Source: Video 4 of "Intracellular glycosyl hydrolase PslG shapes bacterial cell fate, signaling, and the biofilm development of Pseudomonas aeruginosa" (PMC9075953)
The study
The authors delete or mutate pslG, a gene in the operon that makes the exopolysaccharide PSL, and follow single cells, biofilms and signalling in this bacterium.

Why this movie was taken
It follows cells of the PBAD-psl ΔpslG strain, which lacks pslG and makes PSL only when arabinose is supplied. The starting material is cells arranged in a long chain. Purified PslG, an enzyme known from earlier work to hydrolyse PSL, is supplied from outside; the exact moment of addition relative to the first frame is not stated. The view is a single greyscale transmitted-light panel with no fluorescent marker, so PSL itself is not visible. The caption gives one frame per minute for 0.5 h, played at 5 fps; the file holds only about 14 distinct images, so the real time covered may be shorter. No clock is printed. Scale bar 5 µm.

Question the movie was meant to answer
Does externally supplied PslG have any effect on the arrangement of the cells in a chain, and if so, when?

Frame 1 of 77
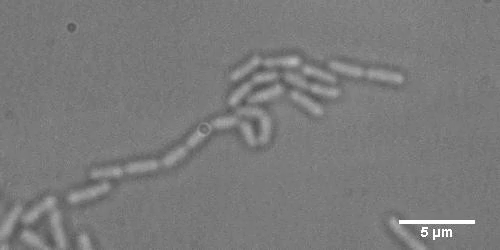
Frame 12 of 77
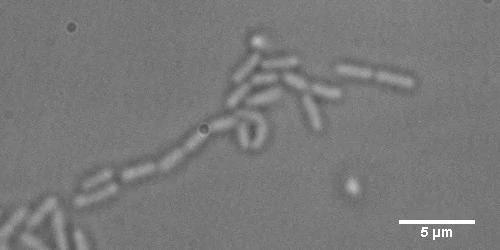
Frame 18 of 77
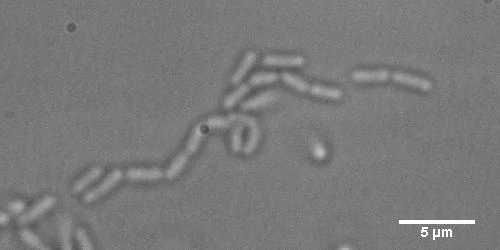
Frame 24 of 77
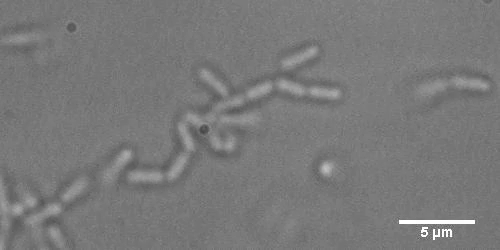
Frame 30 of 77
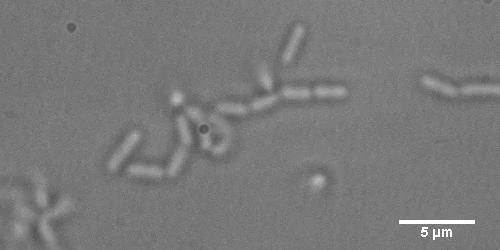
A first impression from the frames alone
Cells may lose their grip on the surface before, or together with, their grip on each other. Seen: in frames 1 and 7 nearly every chain cell lies flat, in focus and almost still. From about frame 12, and strongly by 18-30, still-linked cells swing, tilt, blur and stand on end, including the hook and the distant cluster, while many pole-to-pole links hold. Known: PSL also acts as a surface adhesin. Inference: supplied PslG may cut cell-surface PSL first. The chain would then be freed to move, and some junctions would break only because the released cells are pulled about. This would be a second action of the enzyme, separate from cutting sister-sister tethers. Flow starting with enzyme delivery could give the same onset.

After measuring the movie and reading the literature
Enzyme-treated bacterial chains loosen; order stays unclear
In a film of chained bacteria given an enzyme that cuts their glue, cells began to swing and lift within about two to four minutes, but two of seven measured end-to-end contacts had opened by three minutes while their cells lay flat, and without a control the film cannot show whether the grip on the glass failed first.

Does PslG free chained Pseudomonas from the glass before it frees the cells from each other? This film cannot tell. No buffer or inactive-enzyme control, PSL stain during treatment or marked time of addition is available, and there are only 13 distinct images, one per minute by comparison with Figure 5B. The lower part of the last image is a stale copy.

The rise in movement is real. Matched cells moved a median 0.15 um (n=17) and 0.17 um (n=15) in the first two minutes, then 0.42 um (n=13) and 1.42 um (n=8), while a fixed spot stayed still. Tilted, blurred and end-on cells appear from the third image. One row of four leaves its place but stays joined until 8 min.

A strict surface-first order is not general. Of seven end-to-end pairs measured, one opened by 2 min and a second by 3 min with the cells lying flat. The first gap went from 0.20 to 0.86 um as its cells moved 0.09 and 0.42 um, and brightness across it fell from +0.31 to -0.60 of cell-body level. The second widened from 0.27 to 0.67 um with no step above 0.28 um. Five of seven did not open in the span measured. 

Some measurements speak the other way. Edge sharpness fell in 14 of 15 cells over the first two minutes and partly recovered in several, so slight early lifting, a small focus change or compression could all be present. The cell at the first open joint was turning. One pair that looks joined read a wide gap from the start, and two joints counted as holding also dimmed.

The other movies do not decide it. In Video 3, with no enzyme mentioned, a flat arm of several cells separates within five minutes, and the paper says bending breaks untreated chains. In Video 5 linked chains swing near its start, one isolated cell stands up and lies down again, and segmented cell area falls by about half.

The source paper reports break-up at 4 min and full separation after 12 min, not surface release; touching cells remain at 12 min. PSL is already reported to serve both kinds of contact, though cellulase-freed cells still attached. Parallel, uneven loosening is my best guess at 45%. Deciding it needs active against inactive PslG under the same flow, imaged every second from before addition.

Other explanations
(1) Junction cutting only, about 25%: the glass hold is weak from the start and freed segments swing. FOR: early openings; strain attaches poorly even with PSL induced; an arm separates without enzyme in Video 3. AGAINST: a still-joined row of four and the hook leave their places.
(2) Surface PSL cut first, joints then torn (the reader's account), about 15%. FOR: sharpness drop in 14 of 15 cells by 2 min; strong motion precedes later losses such as the cell leaving the row at 9 min. AGAINST: 2 of 7 pairs open while flat, with A and B moving 0.28 um per minute or less.
(3) Flow or medium exchange at delivery, no enzyme effect on the surface, about 14%. FOR: flow cells are run, stopped and restarted for staining; no delivery protocol for chains found. AGAINST: motion is in mixed directions and grows over minutes; one frame per minute cannot settle it.
Active motility can contribute to any: 1 isolated cell in Video 5 goes flat, upright and flat again (file frames 13 to 73), so tilt alone is not proof of lost adhesion.
(4) Imaging alone, about 1%: stage drift is excluded, but a small focus change is not; it could explain the mild sharpness drop, not the large swings.

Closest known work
PMC9075953 (source, opened): same film; reports chain break-up by PslG. Left over: mobility and lifting from the glass, and joint-by-joint order.
PMC2654510 (2009, passages opened), nearest known for mechanism: PSL promotes cell-cell and cell-surface interaction and holds cells on the surface. Contrast: cellulase freed PSL from cells yet they attached as well as untreated ones (data not shown there). Not live chains, not PslG.
PMC13664999 (2026, passages opened): PslG on mature biofilms; thickness lower at 5 min, PSL stain gone by 30 min; no single-cell order.
PMC6215810 (word search only): PSL and surface motility; no match for PslG.
PMC7237758, PMC13055296, PMC11891150: search openings only, PslG against biofilms.
Yu 2015 and Zhang 2018, cited by the source, were not found and not read. New, if anything: timing of swinging and of individual openings in one film.

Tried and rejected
A fixed low threshold gave many false objects and was replaced by local-background segmentation with hand-matched identities. Ambiguous cells after 3 min left out. Automatic upright counts in Video 5 missed end-on cells plainly visible (a check against 39) and are not used. A first joint-profile run printed nothing, repeated in a check. Pair A-B was measured by mask gap only, not by intensity profile. Cell c4 vanished between 1 and 2 min; it may have lifted off, so it is not used for either order. Video 3 is a weak control (5-min steps, no known medium exchange). Videos 1 and 2 (10-min steps, fluorescent) were not opened.

